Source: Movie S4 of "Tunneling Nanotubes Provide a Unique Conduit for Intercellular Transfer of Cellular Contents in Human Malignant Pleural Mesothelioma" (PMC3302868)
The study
The authors culture human mesothelioma cells and look for tunneling nanotubes, a term from earlier work for long, thin, actin-based extensions that join cells and hang free above the culture surface. They test how culture conditions and drugs affect them, and whether material passes between cells.

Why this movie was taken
It belongs to the live imaging used to follow cell extensions over time. Unlabelled living cells are filmed in a single panel by transmitted light (the paper says brightfield; bright halos in the frames look like phase contrast). There is no fluorescent marker, so grey levels are optical contrast only. Frames are 15 min apart for 24 h, at 37°C and 5% CO2; the printed clock runs from 0 to 1 day. Scale bar 60 µm. The caption does not name the cell line (probably MSTO-211H, used for most of the experiments) or the medium, and mentions no drug.

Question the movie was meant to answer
Do extensions form between separate cells during a day in culture, and if so how, how fast, and what happens along them?

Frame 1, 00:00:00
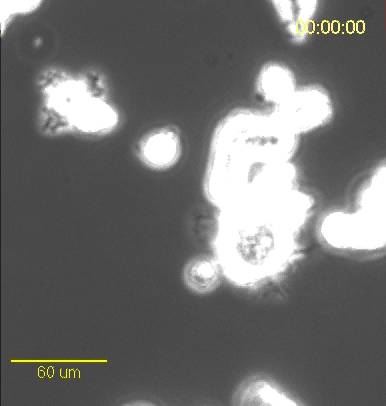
Mesothelioma cells are tumour cells from the lining of the chest cavity, and they keep both epithelial adhesion and an active, migratory actin cytoskeleton. Actin polymerising under the membrane pushes out lamellae and finger-like filopodia, myosin pulls them back, and adhesions decide whether the cell spreads or stays rounded. In other work, tunneling nanotubes arise in two ways: a protrusion reaches a neighbour, or two touching cells move apart and draw out a membrane thread. This movie can help tell these apart, although 15-minute sampling will miss fast steps, and brightfield contrast alone cannot show actin content or a continuous cytoplasm.

At the start, the cells are mostly rounded or clumped and poorly spread, their thickness giving intense halos. The central aggregate, over 100 µm long, holds several cells pressed together with unclear borders. Its lower flank facing the right-hand group carries short, spiky projections, and the pair at upper left extends grainy, ruffled lamellae, so protrusive activity is already under way. A lone round cell sits roughly 20 µm from the aggregate. No thread visibly spans these gaps, though glare could hide a fine one near cell edges. The rounding probably reflects recent plating or weak adhesion.

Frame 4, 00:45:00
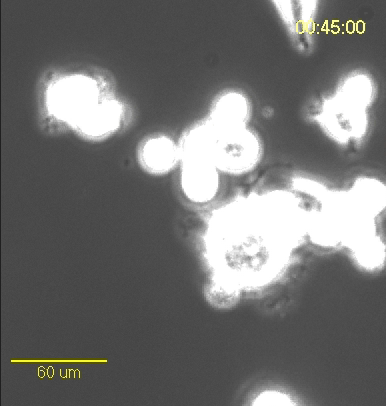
The cells are rapidly exchanging neighbours, with adhesions lost on one side of the aggregate and gained on the others. Two rounded cells, probably the pair attached at its top, have left within the first 15 minutes and now sit about 30 µm from the nearest cluster. No thread visibly bridges that gap, so this separation gives no evidence for the pulled-apart route, although a thread could have broken between frames. Such speed suggests weak substrate adhesion, perhaps with some passive drift.

Meanwhile the right-hand group meets the large, spiky-edged cell by 15 minutes and later broadens that contact. The upper aggregate resolves into several rounded cells, which shift until they appear to touch the lone cell, itself nearly stationary. Here the bodies close the gap, with no long extension seen first.

Between this cluster and the large cell, a thin, dark-edged sheet appears by 45 minutes, probably a ruffling, actin-driven lamella. Its curved edge could pass for a nanotube, but it seems to border a sheet and shows no clear free-hanging span.

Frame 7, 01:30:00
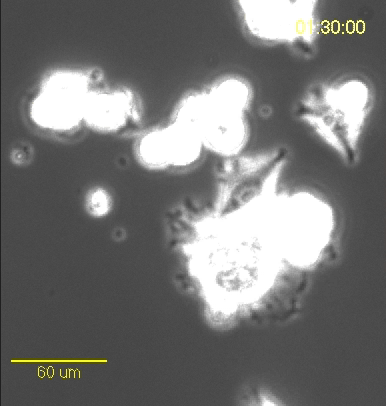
The cells are now gripping the substrate more firmly, and actomyosin tension is probably shaping them. The right-hand group draws in tightly against the large cell, whose margin shows darker ruffles and spikes. Above it, the thin sheet has become an angular body with a tapered tip and a nucleus-like oval, so it is probably a separate cell flattening out rather than just a lamella, as I suggested earlier.

The triangular cell at upper right sends a tapering process that appears to touch the right-hand group at 01:15. By 01:30 the group has pulled in and the tip is free, roughly 30 µm away, with no visible thread. Contact and separation therefore left no nanotube here, unless one broke between frames.

At upper left, a short, thin extension newly reaches the once-lone cell. This is the first candidate for the protrusion route, but it may be an attached filopodium or lamella edge, and the image cannot show whether it hangs free.

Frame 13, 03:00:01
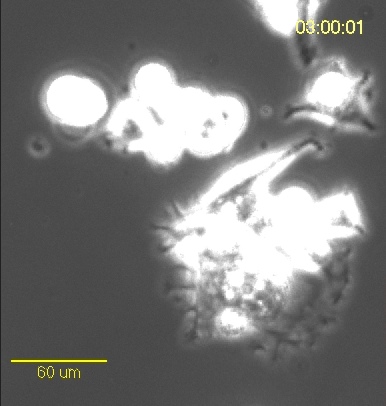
The large cell is now spreading fast. Actin assembly is probably driving its lower lamella outward by roughly 25 µm in 90 minutes, while straight filopodia-like spikes radiate around its margin. The angular cell above stretches into a spindle whose hooked tip extends about 20 µm toward the triangular cell. A gap remains, so this is directed protrusion without a connection.

The large cell's left margin reaches toward the small round body around 02:00, and by 02:15 the body is at that margin. It is then lost in the glare, so adhesion, a pull inward or uptake are all possible.

The short upper-left extension I called a candidate soon gives way to body contact: its cell joins the middle cluster by 02:15, then parts from its rounded partner by 02:30. They touch again at 02:45, and by 03:00 that partner is smooth and round. The thin curved band beside it runs parallel to its outline, as a similar band did around the same cell earlier, so it is probably the optical halo of a thick, rounded cell rather than a drawn-out thread.

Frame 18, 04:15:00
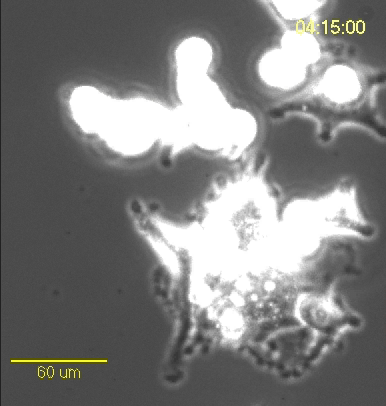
The cells are still probing and withdrawing faster than they make lasting connections. The spindle's tip fans out just short of the triangular cell at 03:15, yet the whole process is gone by 03:30. Its adhesions probably failed and actomyosin tension pulled it back. Filopodia then grow from that margin and by 04:15 reach, or nearly reach, the upper cluster. They are short and tapered, so they remain only candidates for protrusion-first connections.

The triangular cell probably captures a small particle that had lain still on the substrate: the process tip meets it by 03:30, and a similar bright spot then lies progressively nearer the body, about 18 µm from the tip by 04:15. Retrograde actin flow could carry it along the surface, but internal transport is possible.

At upper left, the rounded partner rejoins the cluster by 03:15, again by body contact.

The "large cell" now looks like several overlapping cells: a nucleus-like oval within an angular body emerges beside its lower lamella, while a thick process extends down its left flank.

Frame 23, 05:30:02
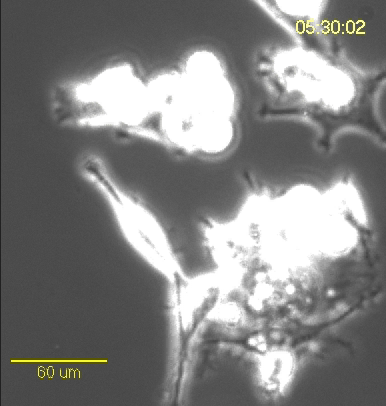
The cells are polarising and breaking away from the mass. The process on its left flank now appears to belong to a separate bipolar cell, which stretches from about 110 µm to at least 160 µm as its lower end leaves view. Protrusion at both ends, anchored by adhesions, probably draws out the body. A second arm from the mass runs alongside the lower process, so a continuous cytoplasm cannot be inferred. Its upper tip stops about 25 µm short of the upper-left cluster.

The filopodia I called candidates lead to contact with the upper cluster at 04:45, but by 05:00 the cells have parted, leaving stubby spikes and no visible thread. The cluster's rounded cells keep swapping places, and one briefly meets or nearly meets the triangular cell's process.

Below, the cell with the nucleus-like oval moves about 45 µm while the lamella beside it reshapes. The thin, dark lines nearby may be lamella edges or retraction fibres. Rounded cells beside the triangular cell begin spreading. Its particle has stalled, so inward transport was not sustained.

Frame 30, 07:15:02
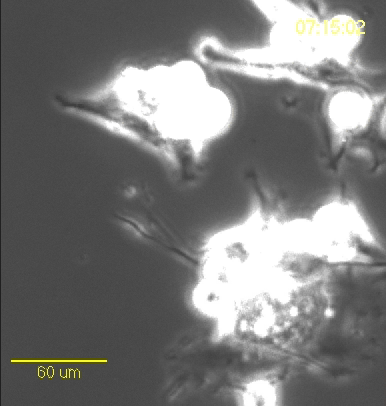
The bipolar cell reverses its escape. It is still stretched at 05:45, but by 06:00 it is a smooth ball with both arms drawn in, leaving only thin remnants beside it and where the lower arm lay. Adhesions at its ends probably failed, letting actomyosin tension snap it back; mitotic rounding is possible, though no division is seen. By 06:15 it is no longer separate and has probably rejoined the mass as its rounded left lobe.

Where it had stretched, a forked process joins that lobe at 06:15 and lengthens from about 30 to 60 µm by 07:15, ending as fine threads. Their outer ends stay nearly fixed while the mass draws back, so they are probably retraction fibres stuck to the substrate; softer focus from 06:45 exaggerates how thin they become. They reach no cell, so length and thinness alone do not make them nanotubes.

At upper right, a cell separates from its rounded neighbour and extends a blunt process that touches or nearly touches the upper cluster from 06:30. This is a broad, protrusion-first approach. The triangular cell's process shortens by about 20 µm, leaving its dark tip at the end of a faint, thin sheet. Below, the lamella breaks into dark, beaded remnants, then shows again as a thin sheet.

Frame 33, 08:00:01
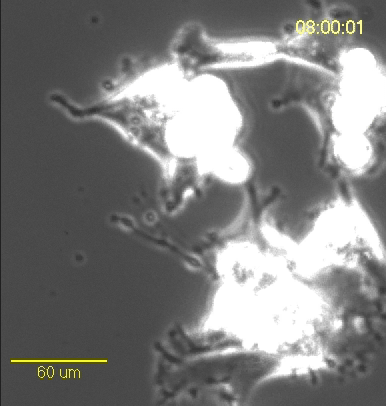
The cells are closing gaps in two ways, and neither needs a long thread. At upper right, the advancing cell keeps its blunt process extended until the tip overlaps the upper cluster by 07:45, then fans into a broad foot by 08:00. It probably used actin-driven protrusion, then adhesion. From that cluster, a rounded lobe, probably a cell, moves down to meet or nearly meet a spike on the mass that had stayed almost still, so here the body approaches the waiting spike.

The mass draws back further while the longest thread's outer end stays put, lengthening the thread from about 60 to 75 µm and leaving it beaded. This strengthens the retraction-fibre reading, since fibres of this kind can swell locally in other cells, where membrane tension can start the swelling (PMC9950420). The abrupt thickening of threads and spikes at 07:30 is probably a focus shift.

The triangular cell's shortened process stays joined to the right-hand cells by a thin, curved-edged sheet that becomes clearer by 08:00, so it is probably still anchored at its tip.

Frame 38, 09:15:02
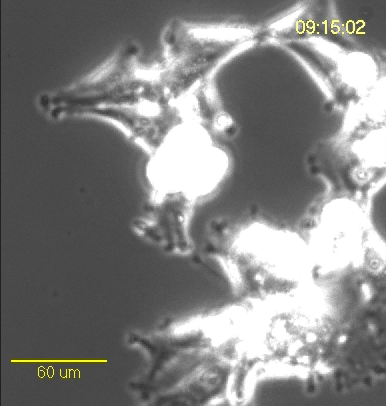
The upper cluster is now flattening and sending out adhesive feet, and one of them meets an old retraction fibre. Its lower foot, probably driven by actin assembly, advances roughly 25 µm as a ridged, spiky lamella. The fibre's once-fixed outer end slips inward about 15 µm, and by 09:00 the foot overlaps the fibre. At 09:15 a fine segment of roughly 20 µm still runs between foot and mass. This is the movie's first good candidate for a thread linking two cell groups, formed by one cell growing onto another's leftover fibre. Contact alone shows neither fusion nor a free-hanging span.

The lobe and waiting spike part by 08:45, and the spike cell then rounds up, leaving no visible thread.

Above, the broad contact narrows to a pinched junction with concave edges, probably two cells pulling on a shared adhesion. The upper-right cell's hooked process holds until 09:00, then retracts within 15 minutes, as when an adhesion fails under tension.

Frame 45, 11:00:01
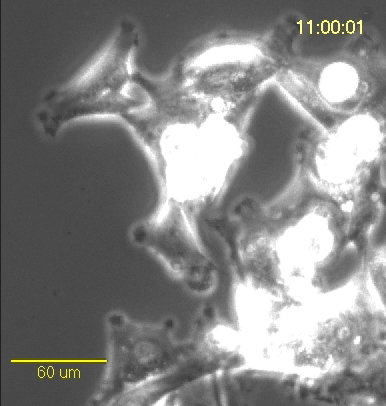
The cells are now closing in through broad contacts, while one fine thread holds on between them. The pinched junction at the top, rather than breaking, broadens as thin sheets spread around it. Its smooth arch sharpens into a straight-sided corner by 10:45, probably because actomyosin pulls through stable adhesions. Cells advance from both sides, so the bare gap they enclose shrinks from about 65 to 30 µm across, and by 11:00 a process from the mass touches or nearly touches the upper cluster.

The cluster's foot advances about 25 µm alongside the mass without merging. My candidate thread still joins their flanks, spanning about 25 µm at 10:00 and shortening as the sides approach. It cannot be made out at 10:30, but a fine line lies along nearly the same path at 10:45 and 11:00, so it has probably lasted about two hours, unless it broke and re-formed. Its straightness suggests tension; whether it hangs free or carries anything cannot be judged.

Below, a spreading cell fills the space between its arms with a broad lamella. A nucleus-like oval becomes clear in it from 10:15 and then stays almost still; the oval lower down at 09:15 drifts away and is lost after 09:45, so this is spreading rather than proven crawling. Fine parallel lines newly cross bare substrate nearby, but their far ends leave view, so retraction fibres remain possible. The round upper-right cell shows no division.

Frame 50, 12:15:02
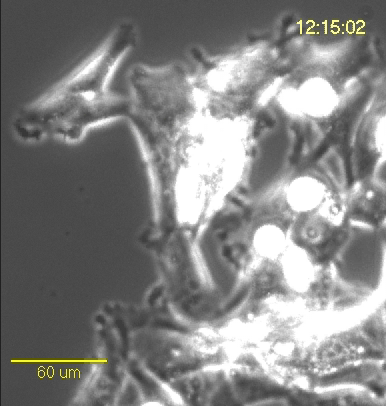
The cells are joining into a flattened network, again mainly through broad, adhesive contacts. The fine thread between the cluster's foot and the mass is still there at 11:15, now only about 15 µm long because the two lie almost side by side. It is lost by 11:45 as spreading margins crowd the space, so the link ends with the cells closing up, not visibly by snapping. Meanwhile the foot pushes down while the lower cell raises a ruffled margin toward it. They touch by 11:30 and overlap from 11:45, probably because actin-driven lamellae advanced from both sides and then adhered.

On the right, two rounded cells part between 11:15 and 11:30. Dark bands and a fan of fine lines then appear where they separated. This fits the pulled-apart route in timing, but the lines seem to lie within or beside thin spreading sheets, so lamella folds or retraction fibres are more likely than free-hanging tubes.

Nearby, a nucleus with a nucleolus-like spot becomes clear as its cell flattens, and the enclosed bare gap keeps narrowing.

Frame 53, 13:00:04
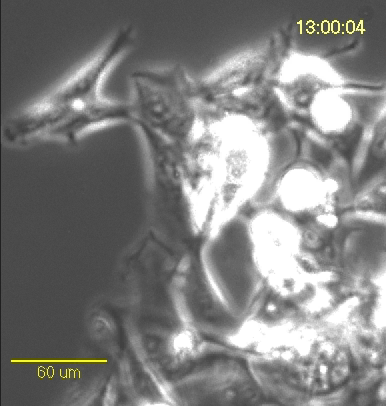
The network is under tension: some edges tear back while others keep spreading. At upper right, the broad outer sheet holds until 12:45, then draws in by 13:00 and its cell body thickens, probably because adhesions failed against actomyosin pull. Two thin lines now cross the newly bared substrate. One, about 20 µm long, appears to end free; the other leaves view, so its far end is unknown. They appeared during withdrawal, which favours retraction fibres over nanotubes growing toward a target, though the second could be a pulled-out link.

The fan of fine lines I described on the right is gone, replaced by spread sheets, which supports folds or fibres. Nearby, the two rounded central cells elongate and merge in outline from 12:30, and nucleus-like ovals suggest flattening rather than fusion. The upper enclosed gap shrinks further.

On the left, the lower cell pushes a thin lamella roughly 20 µm into the open notch. Ruffles thin out across the field by 13:00, perhaps partly a focus change.

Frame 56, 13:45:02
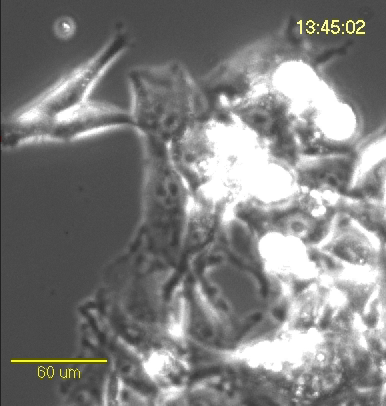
The cells are closing the network's remaining gaps with thin sheets. Lamellae cover the upper bare gap by 13:30. On the left, the lower cell keeps its margin pressed to the cluster's foot, and the open notch becomes a smoother edge, probably through continued actin-driven spreading. Dark ridges cross at their junction from 13:15. By 13:45 a curved strand, roughly 35 µm long, runs from there around the lower gap. It looks tube-like but seems to border a spreading sheet, so a lamella edge is likelier.

A rounded central cell shifts about 17 µm into the upper cluster by 13:30, leaving bright beads behind, possibly blebs or debris. Its outline blends into the cluster, but glare hides the boundary and fusion cannot be inferred.

At upper right, the line leaving view is gone by 13:15, so it left no lasting link; the shorter one persists with a swollen tip, probably a retraction fibre. At upper left, the forked cell's body edges outward while its tapered process stays attached to the cluster, suggesting tension on a firm adhesion.

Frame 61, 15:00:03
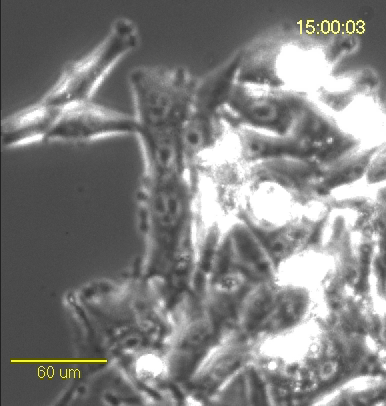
The network is sealing its gaps with spread cell bodies, which leaves little room for threads. The lower gap narrows through 14:15 and is covered by 14:45, with a nucleus-like oval now inside it, so a cell probably crawled in behind actin-driven lamellae. The curved strand around it vanishes as the gap closes, which supports a lamella edge over a nanotube. In the upper cluster, flattening cells show nuclei, and a straight line about 20 µm long between two of them at 14:30 broadens into what looks like a cell border. The rounded cell I saw blending in stands out again as a separate ball, which argues against fusion; no division is seen.

On the left, the notch reopens as the thin sheet withdraws, curling into a ruffle at 14:30, and the cells above pull into a straight-edged band, probably under actomyosin tension. The two upper-right rounded cells part from 14:30, extending blunt processes outward.

The "forked cell" is probably two overlapping spindle cells, since a border now crosses their junction.

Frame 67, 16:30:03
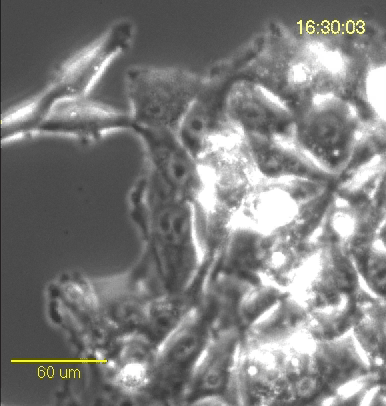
The cells are now packing like an epithelial sheet, pulling on shared junctions rather than extending long links. In the upper cluster, a granular, flattened cell draws its angular outline into a teardrop from 15:45, and by 16:30 its tip and several neighbouring cells' edges converge on one dark point. Actomyosin pulling on a common adhesion would explain this. The straight lines radiating from it look thread-like, but they follow cell margins, so they are probably borders.

At upper right, a rounded cell's intense glare persists to 16:15, then breaks up into a spread sheet by 16:30, suggesting rapid flattening.

On the left, oblique borders show that the straight-edged band is several cells end to end. Its outer edge becomes uneven, with a ruffled bulge, while the spindle cell's attached process now appears to continue as a dark line along one border, probably overlap. Below, the lower cell pushes its ruffled corner about 11 µm outward, leaving a thin, arched web across the notch.

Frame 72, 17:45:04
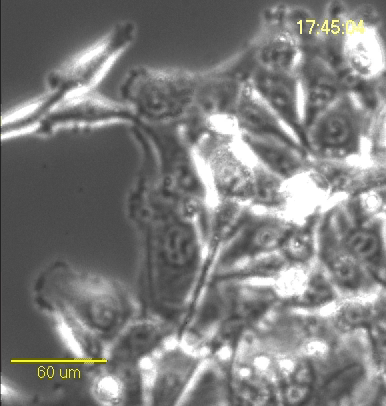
The cells are exchanging neighbours inside an increasingly tight sheet. In the upper cluster, they flatten until several nuclei show, and a straight border sharpens between two of them from 17:15. The rounded cell moves about 20 µm toward the old meeting point of the borders and probably covers it by 17:30, while a new meeting point forms above. Actomyosin shortening some junctions while others lengthen would explain this, so the first point was probably not a fixed anchor.

Between the left-hand band and the central cells, two or three dark lines draw into one taut strand, roughly 65 µm long by 17:45. It is this interval's most tube-like structure, but it lies between crowded cells and did not grow across a gap. A squeezed cell process or compressed border is likelier; free suspension and transport cannot be judged.

At the notch, the lower cell's nucleus moves about 10 µm outward behind a broad lamella, indicating crawling, and the thin web is replaced by a narrow cleft.

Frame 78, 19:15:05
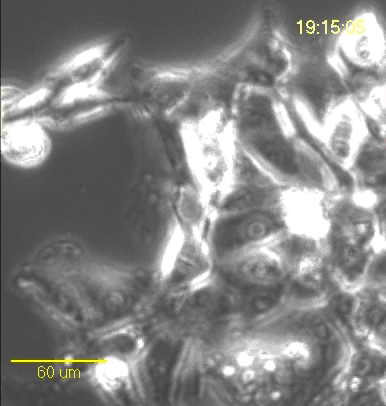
Part of the sheet is contracting, and neighbours seem to take up the room. In the upper cluster, the cell with a clear nucleus narrows gradually through 18:45, then within 30 minutes thickens into a glaring spindle with an elongated nucleus, probably under actomyosin tension. Beside it, a smooth grey area widens; it continues from a thin cell whose own nucleus shows at its edge through 18:45 and stays brighter than open substrate, so it is probably a spreading lamella rather than bared ground, though halos and softer focus at 19:15 hide detail.

A straight dark strand roughly 55 µm long stands out beside the narrowing cell at 19:00. By 19:15 it is bent and broader at one end, so a compressed cell or process is likelier than a nanotube. The earlier taut strand by the left-hand band bends by 18:45 and gives way to angular gaps and short borders, again favouring a squeezed process or border. The band itself fades to a faint sheet, perhaps exaggerated by a focus change.

Meanwhile, the lower cell advances its corner about 11 µm. A round cell roughly 30 µm wide appears below the spindle cells at 19:15; drifting in or sudden rounding is possible.

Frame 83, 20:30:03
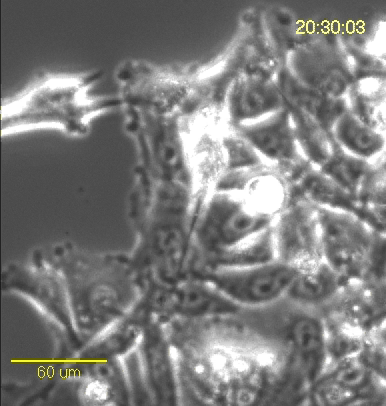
The sheet is recovering from its contraction by respreading. The glaring spindle in the upper cluster flattens by 20:00 into a broad cell with a visible nucleus, so the narrowing was reversible. The smooth grey area beside it shows a nucleus at its edge again by 19:30, which supports a thin neighbouring cell there. The left-hand band regains ruffled edges and nuclei as its angular gaps fill in, though sharper focus probably exaggerates this.

The round cell below the spindle cells is gone by 19:30, which favours drifting. In that same frame, intense glare with ring-like outlines about 30 µm across covers the lower central cells, and by 19:45 it has gone with nuclei again visible beneath. Loose round cells probably drifted over the sheet, although a brief contraction is possible.

Between 19:45 and 20:00 the upper spindle cell pulls its tip back by 20-25 µm, probably after an adhesion failed. A tapered process roughly 20 µm long still joins the spindle pair to the band across bare space. This is a plausible drawn-out link, but it extends an older attached process and may lie on the substrate.

Further in, a thick process below the granular, bright cell thins by 20:00 into a straight dark line, about 50 µm long by 20:30. It runs between crowded cells, so a trailing tail or border is likelier than a nanotube.

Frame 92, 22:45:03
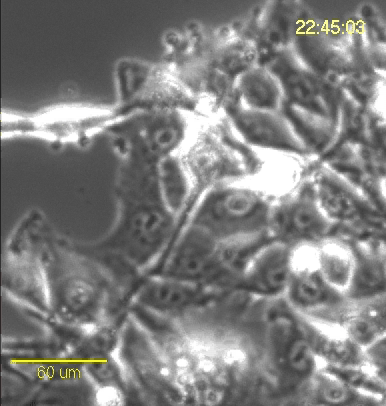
The sheet is pulling itself into a new line of tension, and its longest strand grows from a cell process between crowded neighbours. The dark line below the granular, bright cell thickens and bends by 22:00. By 22:45 it appears to continue toward the lower-left cells, spanning roughly 90 µm. Its several-micrometre width and origin favour a stretched trailing process, perhaps overlapping cell borders, over a nanotube; I cannot judge cytoplasmic continuity. Beside its upper end, the rounded cell draws out into a spindle, its far tip meeting converging neighbouring edges, probably through actomyosin pull on shared adhesions.

At upper left, the spindle pair closes on the band between 21:30 and 22:00. Body contact replaces the tapered link, so that candidate did not lengthen into a lasting thread. The band spreads outward into a smooth, concave edge, consistent with tension between adhesions, while the lower cell raises its ruffled corner.

Two bright, rounded bodies emerge on the right by 22:45. Without a clear mitotic sequence, I cannot call this division.

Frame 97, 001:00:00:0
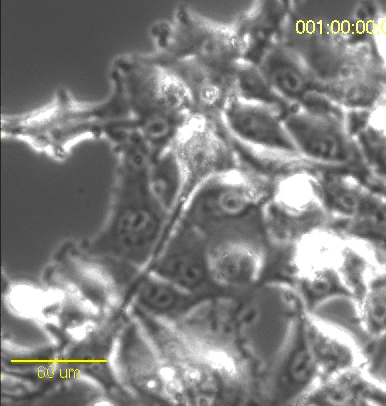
The longest strand now survives a round of contraction around it. It barely moves for the whole interval and keeps nearly the same width, its dark core about 3 µm across. That is well above the 50-900 nm reported for tunneling nanotubes (PMC13237313), even though optics widen fine lines, so it is probably a stretched process under tension. A small bright spot appears near its upper end by 23:15 and is seen again near the same place later, so I cannot infer transport. Continuity and free suspension also remain unproven.

The spindle beside its upper end rounds from 23:00 into a smooth ball. It separates from its bright arm, which still curves into the strand, so the strand may partly be that cell's trailing process. At lower left, the flat crawling cell contracts into bright lobes by 23:15, withdrawing its ruffled corner roughly 25 µm; a ruffled sheet then spreads beside it. On the right, the rounded bodies join a larger glaring group while smooth gaps open below, probably bared substrate. Actomyosin pull or early mitotic rounding could explain the rounding, but no division is seen.

Over the day, contacts form mainly by spreading and body contact. Thread-like links are few: one fine thread lasted about two hours, and the others are brief or ambiguous.

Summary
The mesothelioma cells change from rounded clumps into a nearly continuous, tense sheet. Probably, actin-driven lamellae and filopodia extend them, adhesions hold the gains, and actomyosin pulls back whatever is poorly anchored. Over the first 5 h the cells swap neighbours, probe and withdraw. A bipolar cell stretches to about 160 µm by 05:30, then becomes a smooth ball by 06:00 and rejoins the mass by 06:15. The retreating mass then draws out threads up to about 75 µm long by 08:00, probably retraction fibres. From about 08:00 adhesive feet and sheets join the clusters, forming a flattened network by 12:15. Lamellae and spreading cells close most inner gaps by 15:00, and cell borders converge on one point at 16:30. Parts of the sheet contract around 19:15, respread by 20:30, then tighten again. By 24 h it is broadly flattened, with visible nuclei, some rounded cells and a strand of roughly 90 µm. Spreading, and cells entering from outside the view, could explain the greater coverage; no division is clearly seen.

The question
The movie answers this partly. Cells do extend processes that reach neighbours, but most lasting contacts form through broad lamellae, blunt processes or body contact (07:45–08:00, 11:30–12:15). The best thread between groups forms at about 09:00, when a foot meets a retraction fibre still attached to the mass. It spans about 25 µm and can be followed to 11:15, except at 10:30, so it probably lasts about two hours; it shortens as the cells close in and is lost among their margins by 11:45. Early separations (00:15, 01:30, 05:00) leave no visible thread. The longest strand develops from an existing process after 20:00, spans roughly 90 µm by 22:45 and persists to 24:00, but it lies among crowded cells and its dark core is about 3 µm wide, against 50–900 nm reported for nanotubes (PMC13237313). The study's companion films show fine, straight threads crossing bare space between well-separated cells; no comparably long, lasting thread appears here. No transport is established along any link. Actin content, free suspension and cytoplasmic continuity cannot be judged, so nanotubes are neither shown nor excluded.

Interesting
1. A retraction fibre may become a link between cells and guide new contact. The fibre is drawn out from 06:15, its outer end slips inward by 09:15, a foot overlaps it from 09:00, and the foot then advances beside the remaining thread until the cells meet. This would be a third route beside protrusion and pulling apart. Confidence is low, from one event. Faster imaging with membrane and actin labels, and fibre cutting, could test whether fibres steer advance or open into both cells.

2. The sheet may remodel through reversible tension. Borders converge at 16:30, the meeting point shifts by 17:30, and one cell narrows to a spindle by 19:15 but is flat again by 20:00. I am fairly confident of the shape changes, less so of actomyosin as the cause. Myosin and cadherin imaging, laser cuts and mild myosin inhibition would test it.

3. Cells round and respread without visible division, as in the bipolar cell at 06:00 and the upper-right cell that flattens between 16:15 and 17:00. One central cell, probably the same throughout, stays mostly rounded from about 12:00 to past 20:00, longer than a normal mitosis usually lasts, which favours weak adhesion or a stalled cell. Glare and crowding could hide divisions, so confidence is moderate. Labelled chromatin and adhesions, followed for longer, would separate these explanations.

